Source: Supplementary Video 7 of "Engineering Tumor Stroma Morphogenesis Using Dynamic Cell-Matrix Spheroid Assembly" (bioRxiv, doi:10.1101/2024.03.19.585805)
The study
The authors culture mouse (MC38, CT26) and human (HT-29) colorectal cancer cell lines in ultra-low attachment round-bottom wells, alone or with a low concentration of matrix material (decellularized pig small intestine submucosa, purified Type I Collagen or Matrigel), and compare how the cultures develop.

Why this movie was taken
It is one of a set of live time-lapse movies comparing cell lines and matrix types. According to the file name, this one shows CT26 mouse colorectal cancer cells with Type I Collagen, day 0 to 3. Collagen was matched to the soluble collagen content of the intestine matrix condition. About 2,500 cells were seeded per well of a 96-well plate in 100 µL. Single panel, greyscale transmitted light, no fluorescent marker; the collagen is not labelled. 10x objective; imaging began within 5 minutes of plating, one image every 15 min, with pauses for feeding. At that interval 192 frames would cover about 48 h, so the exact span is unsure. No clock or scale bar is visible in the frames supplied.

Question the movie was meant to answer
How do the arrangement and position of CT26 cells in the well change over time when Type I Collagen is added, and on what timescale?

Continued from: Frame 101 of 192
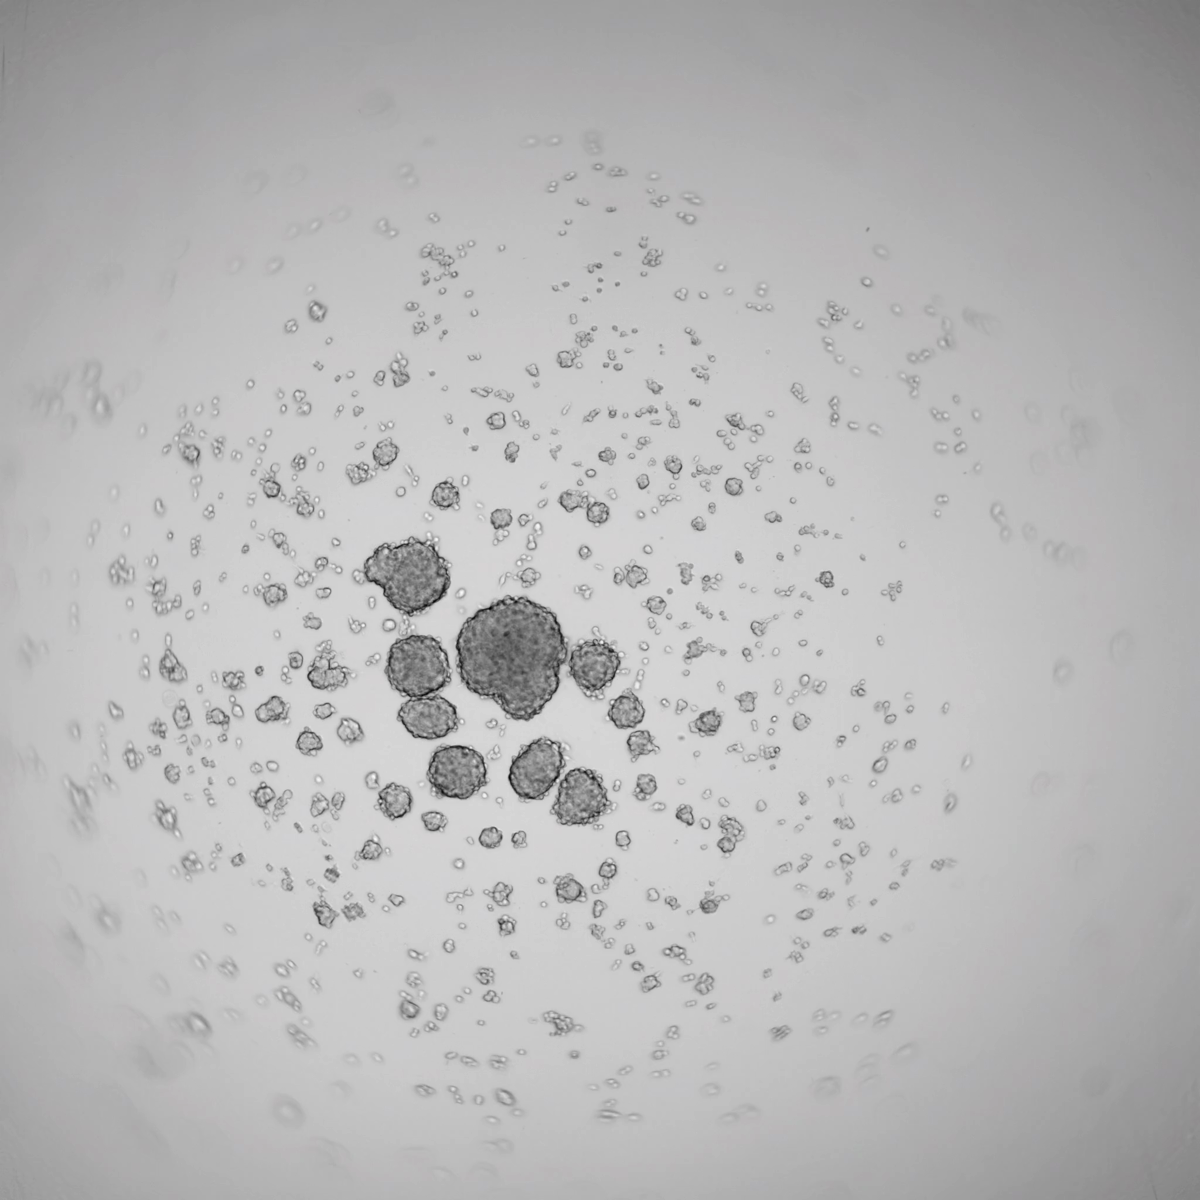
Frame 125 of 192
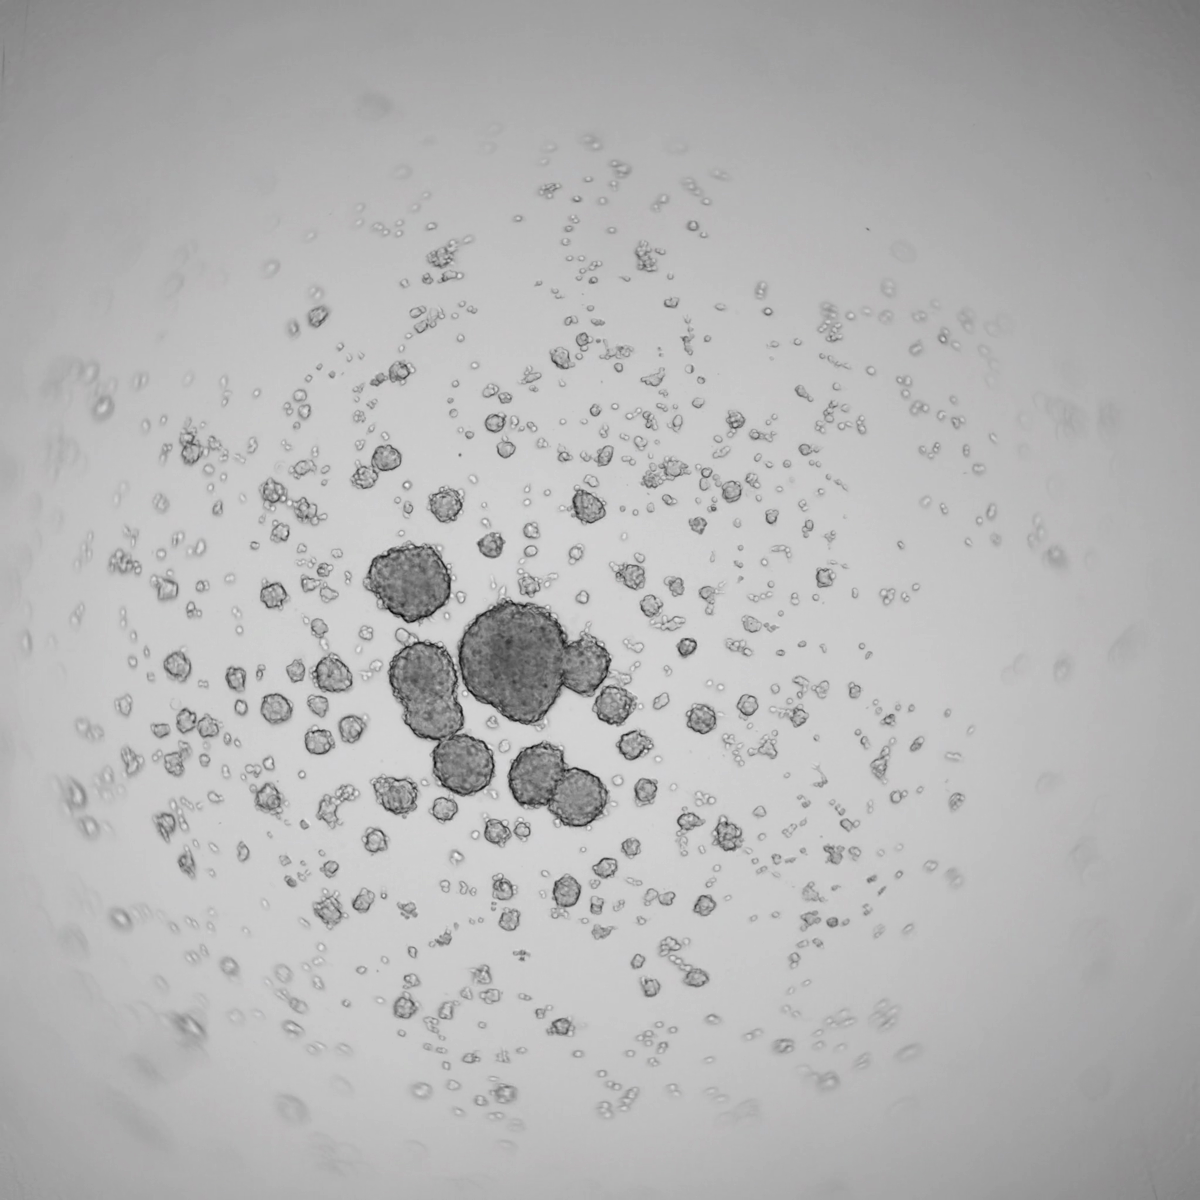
CT26 clumps have moved from holding contact to true tissue fusion over about six hours. The paired islands beside the core lost their dividing boundary in roughly three to four hours, then widened their waist into a bean-shaped body. The island on the core's far side met the core early and broadened its attachment, while the two below the core now share a seam. In each case, adhesive contact probably spread first, letting cells exchange places as cortical tension pulled the lobes together. The same relaxation has nearly absorbed the upper island's knob and the core's bulge.

The cells that had bridged toward the upper island let go of it and gathered on the bean as a small cap, so that link failed. The bean's lower end now touches the next island, and separate clumps are starting to form a chain around the core.

Small clusters have crept inward by about a quarter of a cell width on average, and by roughly half of one beside the core, so attraction is not purely local. Gravity acting on less anchored clusters, or tension in unseen collagen, could explain this. The slope clusters also cover about a seventh more area although there are slightly fewer of them. Merging and compaction would shrink that area, so the cells are probably dividing.

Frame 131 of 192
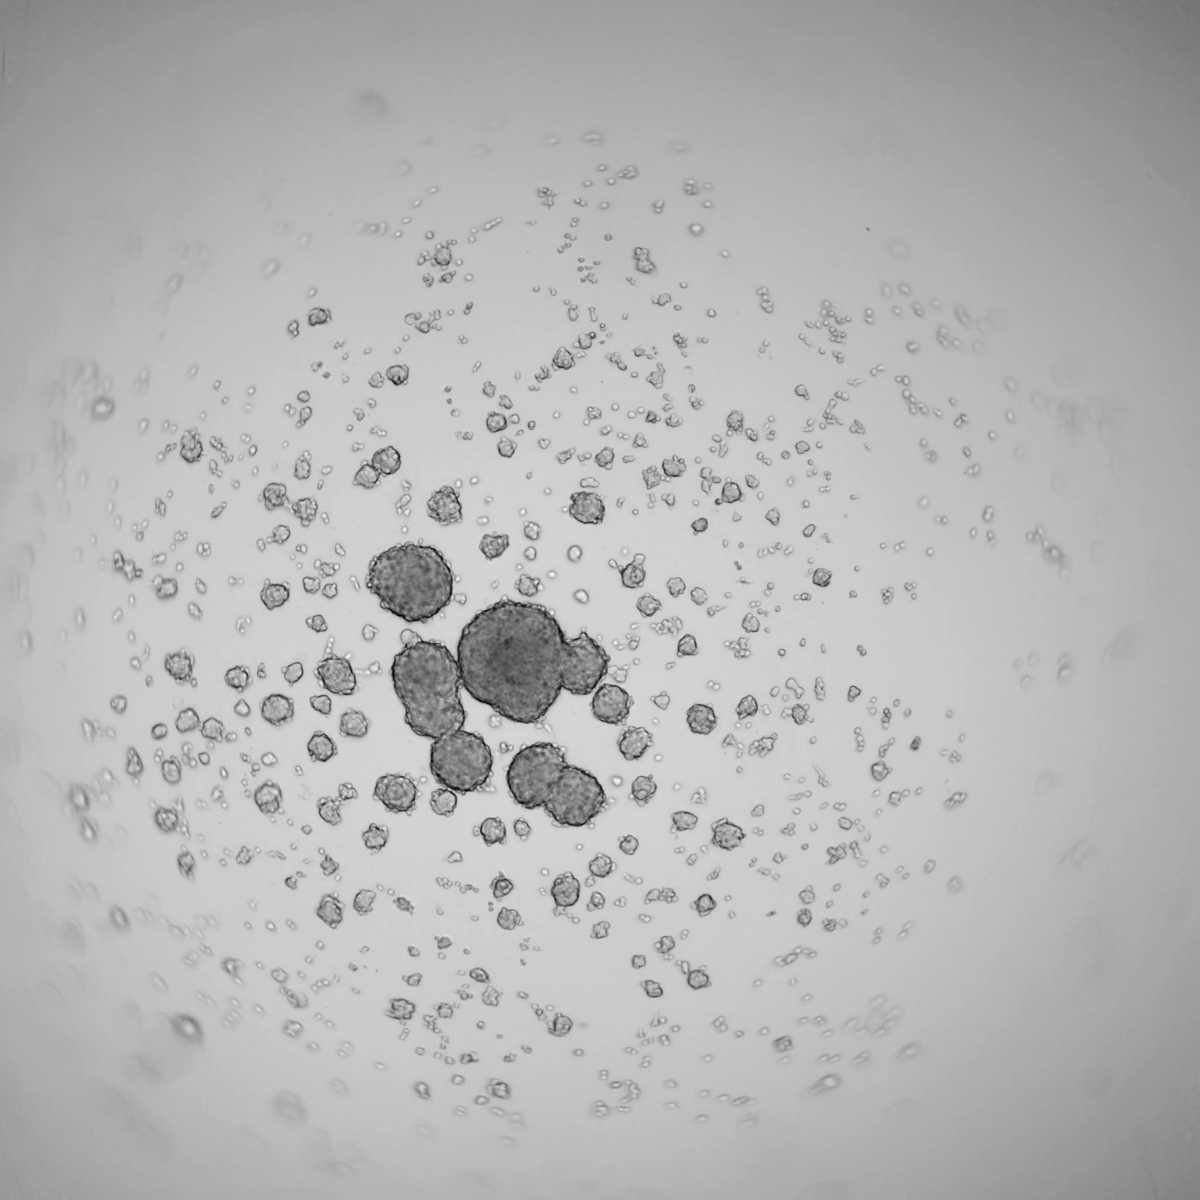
CT26 clumps are still fusing along the chain around the core, and contact is spreading at several joins at once. Over about an hour and a half, the bean-shaped body beside the core filled most of its waist and now appears to abut the core's flank. If that contact holds, it would join the chain to the core. The island at the bean's lower end has pressed closer, the two islands below the core share a broader seam with a shallower notch, and the core's side island is embedded a little deeper. These slow, steady changes fit spreading adhesion and cell rearrangement under cortical tension.

Several small clusters beside and below the core have also shifted slightly inward from opposite sides, which supports the weak gathering noted earlier. Sliding down the bowl or pull through unseen collagen would both produce it. The upper island has rounded a little more but remains separate, and slope clusters mainly compact in place.

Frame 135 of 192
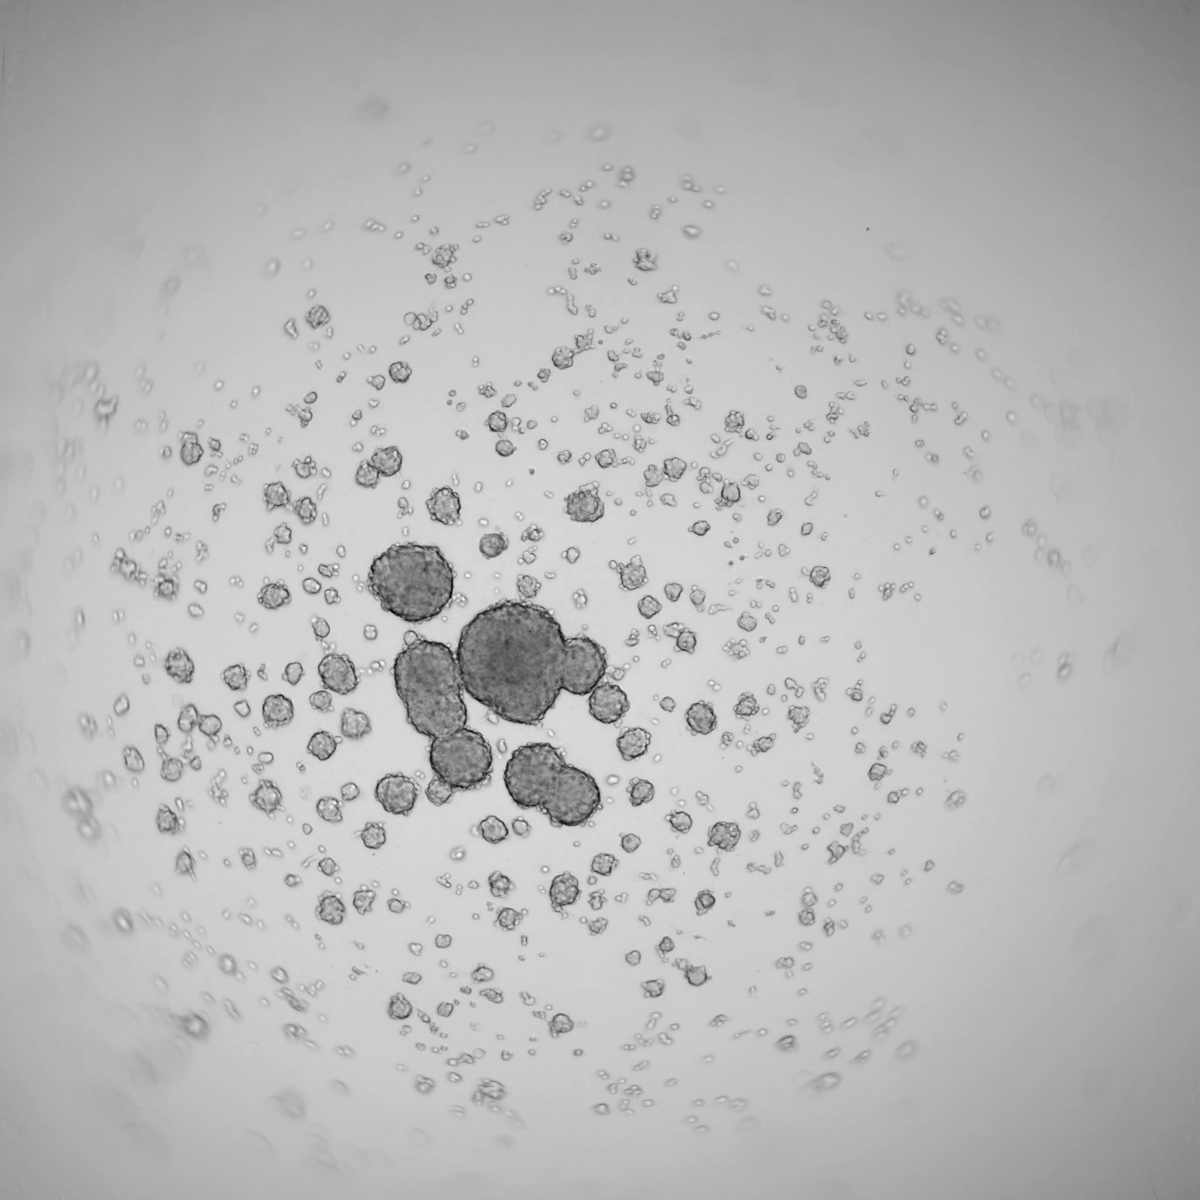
CT26 clumps keep relaxing slowly, and the chain beside the core is recruiting another small neighbour. Over about an hour, a small cluster below the chain's lowest island moved up to its underside and now appears to touch it. It moved a little at first and mostly in the second half of the interval. Downhill rolling, or a short tether of cells or unseen collagen, could bring it in. A small body needs little force to move and so can travel while the large masses barely shift.

The bean still abuts the core's flank, supporting a real contact, but the boundary remains sharp, so tissue mixing has not visibly begun there. The two fused islands below the core have a slightly shallower notch, consistent with cells exchanging neighbours under cortical tension. The upper island stays separate, and a small cluster between it and the core has rounded into a smoother ball in place. Beyond these local changes, the population has not gathered further.

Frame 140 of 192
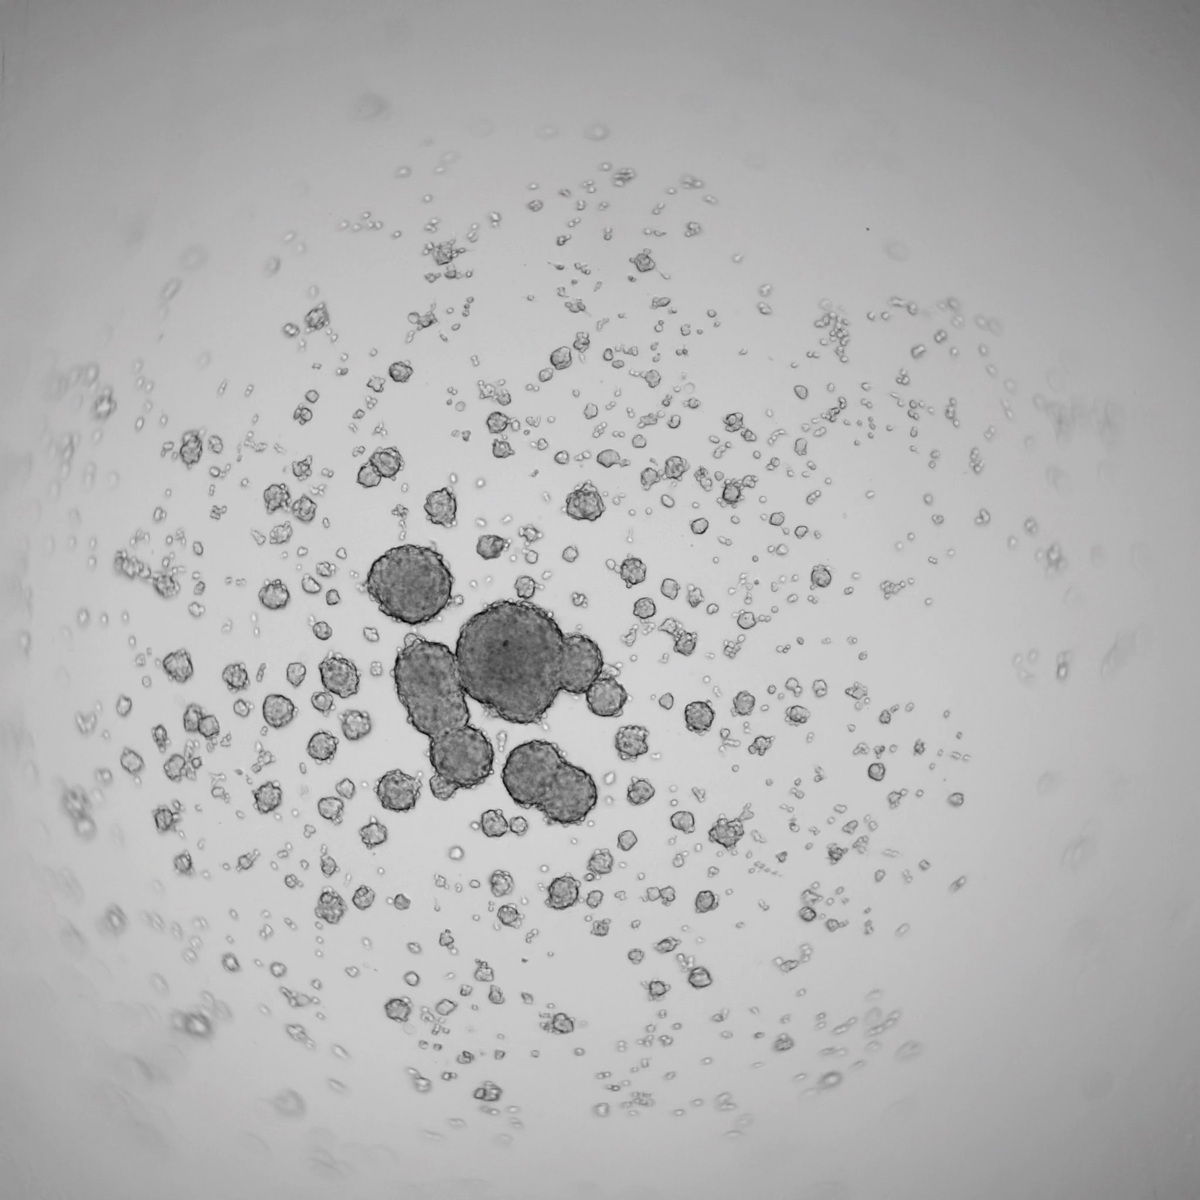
CT26 clumps are still relaxing slowly, and another small neighbour has come up to the core group. Over about an hour and a quarter, the small cluster beneath the core's side island edged toward it, narrowing the gap until the two now appear to touch, though their outlines remain distinct. The cluster recruited earlier under the chain has stayed and nestled closer, so that contact was probably adhesive and not a chance encounter. Downhill settling or pull through cells or unseen collagen could explain both approaches.

The bean's sides have straightened a little and the notch between the fused islands below the core is slightly shallower, as expected from continued cell rearrangement under cortical tension. The bean–core boundary stays sharp, however, so this larger junction is still held at contact without visible tissue mixing. The upper island remains separate and nearly round. Slope cells keep shifting locally, with no population-wide contraction.

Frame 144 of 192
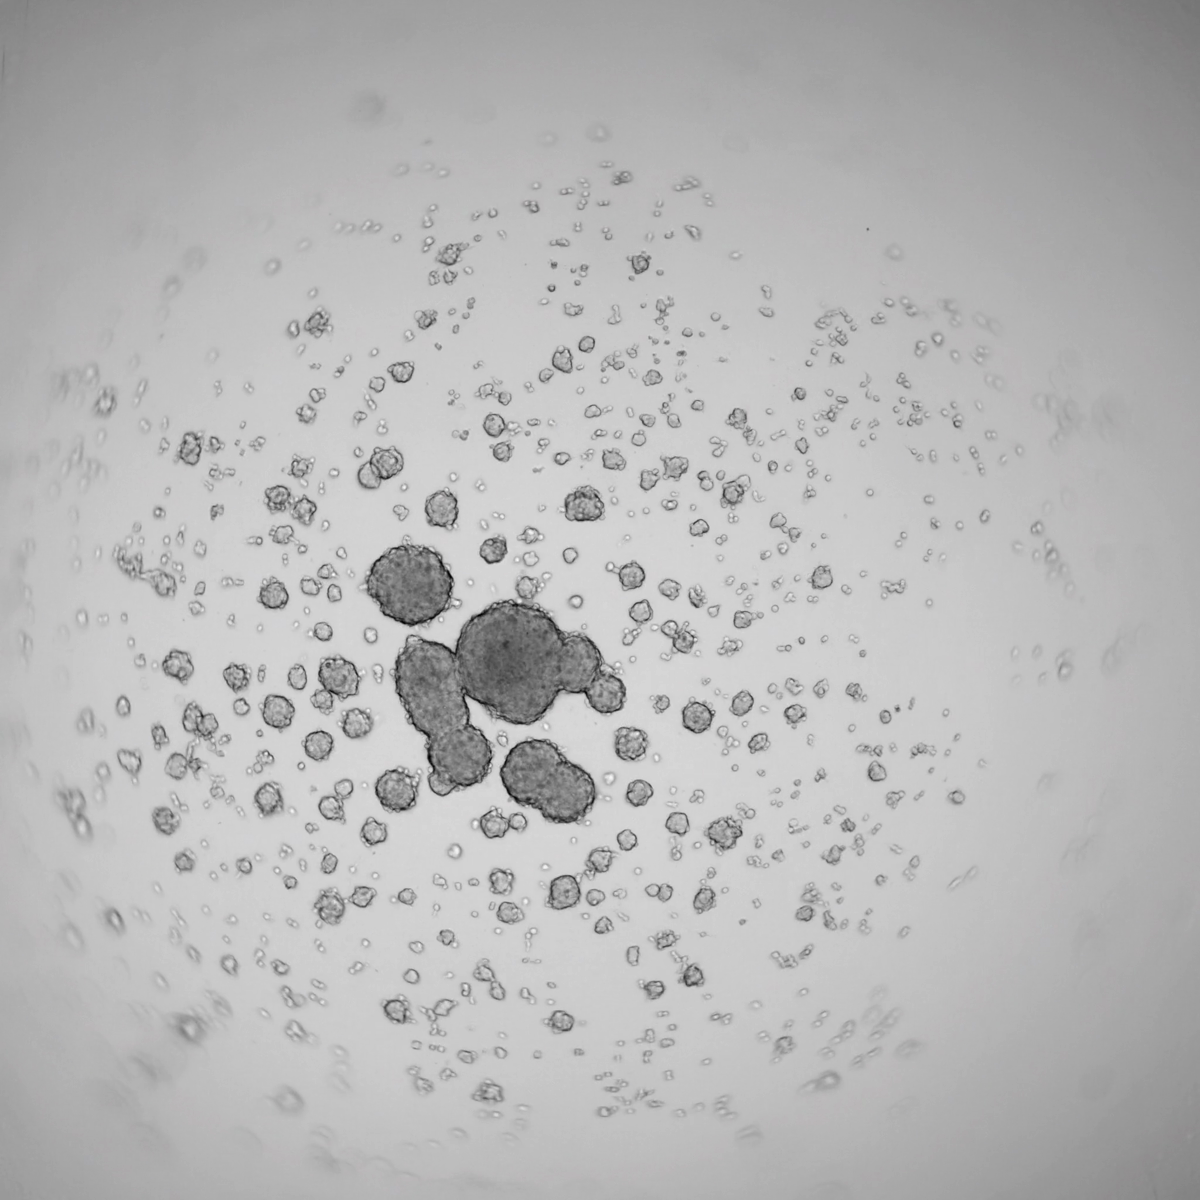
CT26 clumps are mainly strengthening contacts they already had, with little net movement over about an hour. The small cluster under the chain's lowest island has drawn in closer and its outline has smoothed from knobbly to a rounded cap. The cluster beneath the core's side island now sits more firmly against it. Both recruits have stayed attached, which supports real adhesion, probably with actomyosin tension widening each contact once it forms. Collagen could help hold them, but these views cannot separate it from direct cell–cell binding.

Within the chain, the dark boundary between the bean and the lowest island has faded to a thin seam and the waist there is shallower, so these two are passing from contact to mixing. The bean still meets the core along a clear boundary, and the fused pair below keeps a shallow notch, as expected if thick tissue rearranges over many hours. The upper island remains separate. On the slopes, a few loose groups have rounded into tighter balls where they lie, so local compaction continues without obvious wider gathering. Focus was lost for part of the hour, so the order of these small changes is uncertain.

